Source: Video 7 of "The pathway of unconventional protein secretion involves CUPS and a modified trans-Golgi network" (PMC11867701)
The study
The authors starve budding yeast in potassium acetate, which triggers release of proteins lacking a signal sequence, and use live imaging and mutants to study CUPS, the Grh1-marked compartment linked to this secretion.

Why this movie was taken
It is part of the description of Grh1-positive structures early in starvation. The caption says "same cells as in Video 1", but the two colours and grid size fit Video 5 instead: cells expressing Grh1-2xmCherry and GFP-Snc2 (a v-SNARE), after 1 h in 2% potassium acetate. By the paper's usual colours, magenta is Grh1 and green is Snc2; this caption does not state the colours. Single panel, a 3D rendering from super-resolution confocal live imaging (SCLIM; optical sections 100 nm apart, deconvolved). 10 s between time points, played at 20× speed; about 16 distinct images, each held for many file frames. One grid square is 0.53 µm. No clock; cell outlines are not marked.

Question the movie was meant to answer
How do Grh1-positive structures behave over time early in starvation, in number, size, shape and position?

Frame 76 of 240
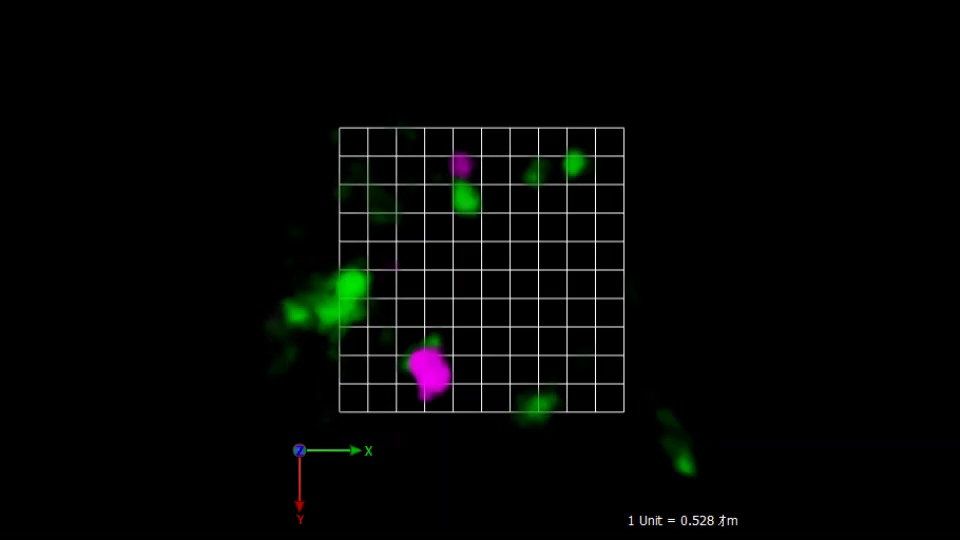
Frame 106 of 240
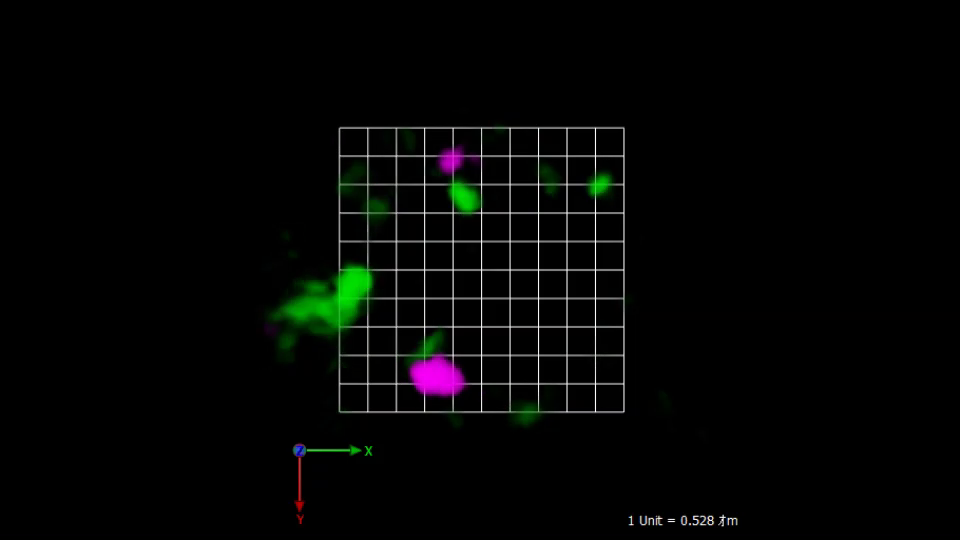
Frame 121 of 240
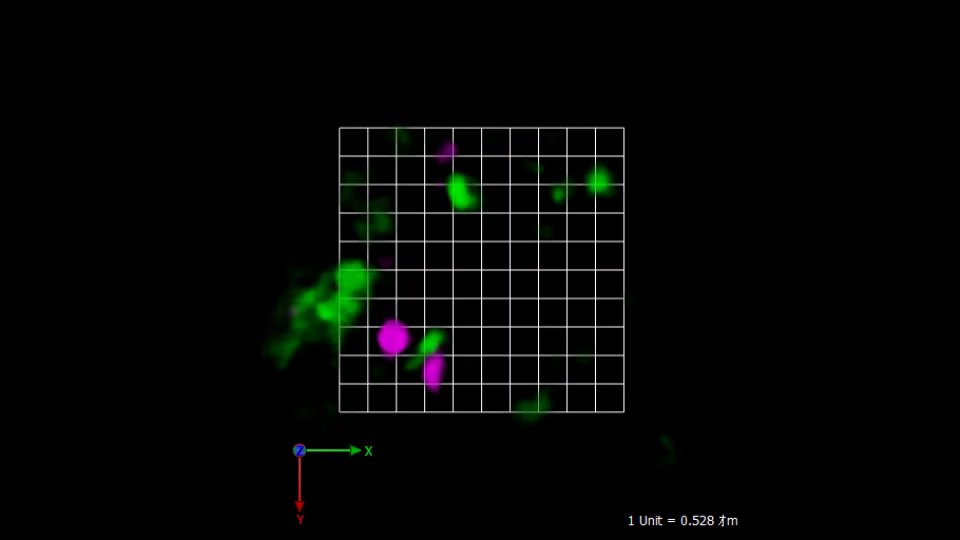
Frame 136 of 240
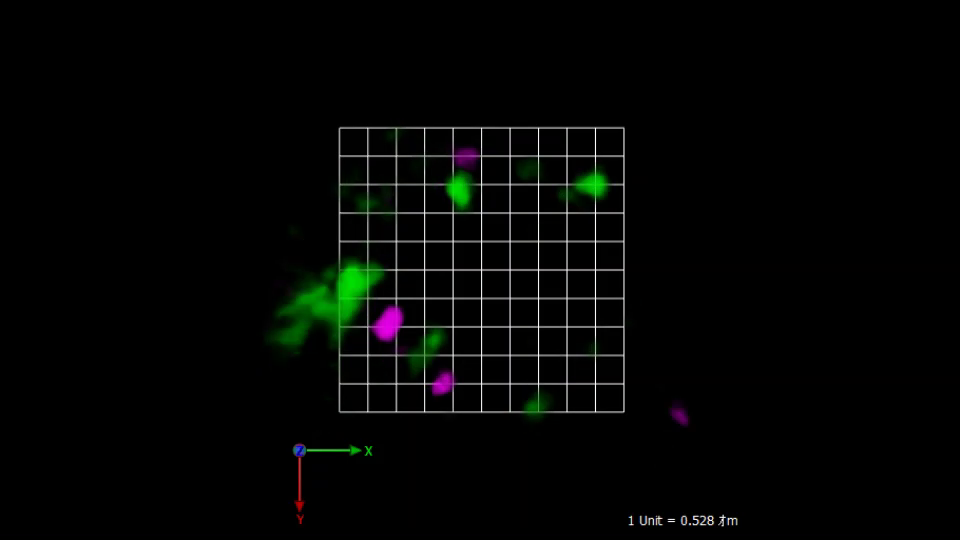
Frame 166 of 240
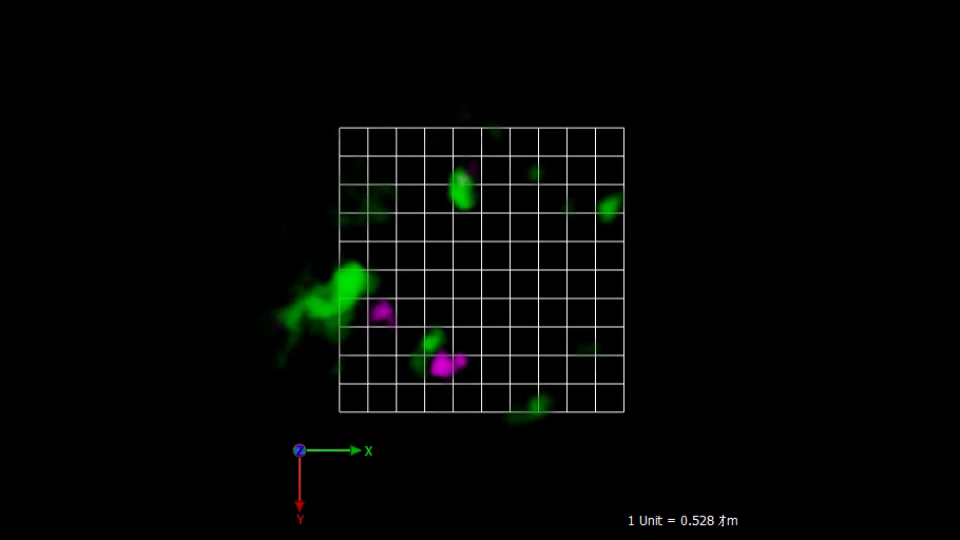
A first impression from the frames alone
One large Grh1 compartment gives way to two bodies on opposite sides of an Snc2 rod within one 10 s step. Seen: the large Grh1 body is broad and irregular at frame 106. At frame 121 a narrow body lies near its old centre and a round body lies about 1.1 µm away, with the Snc2 rod between them. Both are still present at frame 226. Known: CUPS are described as one or two large Grh1 compartments in starved cells, so the step between one and two matters for how they form. Inference: this could be fission, two abutting bodies parting, or a second body arriving from another depth. The combined projected area and signal at frame 121 are a little below the earlier single body, so sharing of existing material is possible. No neck was caught.

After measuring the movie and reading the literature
One large Grh1 compartment becomes two
In one starving yeast cell, a large Grh1-marked compartment is replaced within 10 seconds by two smaller bodies about 1 micrometre apart; this probably is a break-up, and the authors already describe this movie as "potential fission".

The deciding test, the original z-stacks in side view, cannot be run here. What follows is one event in one cell seen from one angle.

Starving yeast gather Grh1-positive membranes into a few large compartments (CUPS). The finding says that one becomes two in a single 10 s step, with a Snc2 rod between them. The change is real. Grh1 is one object in 8 of 8 images before and two in 8 of 8 after, at every threshold from 20 to 120. A body about 0.9 µm across is followed by bodies of 0.67 and 0.55 µm, 0.97 µm apart and then 1.5-1.9 µm. Green structures barely shift, so drift is excluded. The rod lies roughly between them in 8 of 8 images, up to 0.41 µm off the line. It was beside the body from the first image, so separation did not bring it.

The cause is inferred. For break-up: nothing magenta was visible at the new site in 8 of 8 earlier images, and each part carries far less signal than the old body (52% and 73% less). Large bodies that stay single in V13 and V16 drop by at most 21% in 30 steps. Against a simple split: the joint centre jumps 0.74 µm, versus 0.28 µm at most before; no neck is seen, and there are no stable inner lobes. Fading bodies in V6 and V17 also lose more than half in one step. A second body hidden behind the first is not excluded. I give break-up, including the parting of two clustered units, about 65%.

I withdraw my earlier suggestion that both daughters start losing Grh1 because they split. They do dim, but the separate upper Grh1 body dims in the same step, and bodies in V16 and V17 fade without splitting. The combined signal change, -24%, is near normal fluctuation and saturated.

A lasting split into two was found in 0 of 5 other movies opened; V6 fragments and fades instead.

The source paper already makes the claim. Video 7's caption says 'showing potential fission of the Grh1-positive structure', and the text says larger structures 'were seen to fragment at times'. Figures 4-8 and S4 show no still of it. The nearest other paper, PMC4868542, reports Grh1 clusters breaking up in snf7 mutants. What is left is measurement and an untested position of a Snc2 rod.

In short: observation confirmed, cause likely but untested, and already the stated purpose of the movie.

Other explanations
1. Second body hidden behind the first, or entering from outside the rendered depth, about 26%. For: opaque fixed view, saturation, z-elongated Grh1 bodies in Fig. 7 side views, and the joint-centre jump of 0.74 µm. Against: nothing bright at the site in 8 of 8 earlier images, and the remaining body shrank at the same step. A body hidden behind a larger opaque one could explain both, so this is not excluded.

2. Large body jumps 1.1 µm and an unrelated small body takes its place, about 6%. For: the larger part is the far one. Against: 0 of 7 earlier steps exceed 0.28 µm, and the far part has 52% less signal.

3. Artefact (drift, splice, focus, one body recorded twice), about 3%. Against: green static, two objects in all 8 later images. Partial focus or display change is possible for the brightness, since the upper Grh1 body dims in the same step; it cannot produce two positions.

4. The Snc2 rod causes or marks the split: untested. It was beside the body from the first image and stayed in place.

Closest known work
PMC11867701 (opened, source): same event and movie, named potential fission. Left as new: only the numbers (timing, sizes, distances) and the rod's position.
PMC4868542 (opened in passages): wild-type cells with 1-3 large Grh1 puncta are scored as having CUPS; in snf7Δ, immature CUPS break into small vesicle clusters. Same: Grh1 clusters can break up. Differs: mutant, not one wild-type compartment giving two lasting bodies.
PMC10950332 (opened in passages): SCLIM of early-Golgi Grh1; no fission in the passages read.
PMC10095118 (abstract only): Golgi PI4P vesicles at mitochondrial division, a loose analogy.

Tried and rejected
Drift, splice, double exposure: rejected. Visible precursor: none. Stable two lobes inside the large body: none, one two-object reading at a single threshold at frame 84. Simple in-place split: weakened by the 0.74 µm shift of the joint centre. Signal conservation: uninformative, saturated and close to normal fluctuation. 'Splitting starts Grh1 loss': withdrawn, because the separate upper Grh1 body dims in the same step and bodies in V16 and V17 fade without splitting.

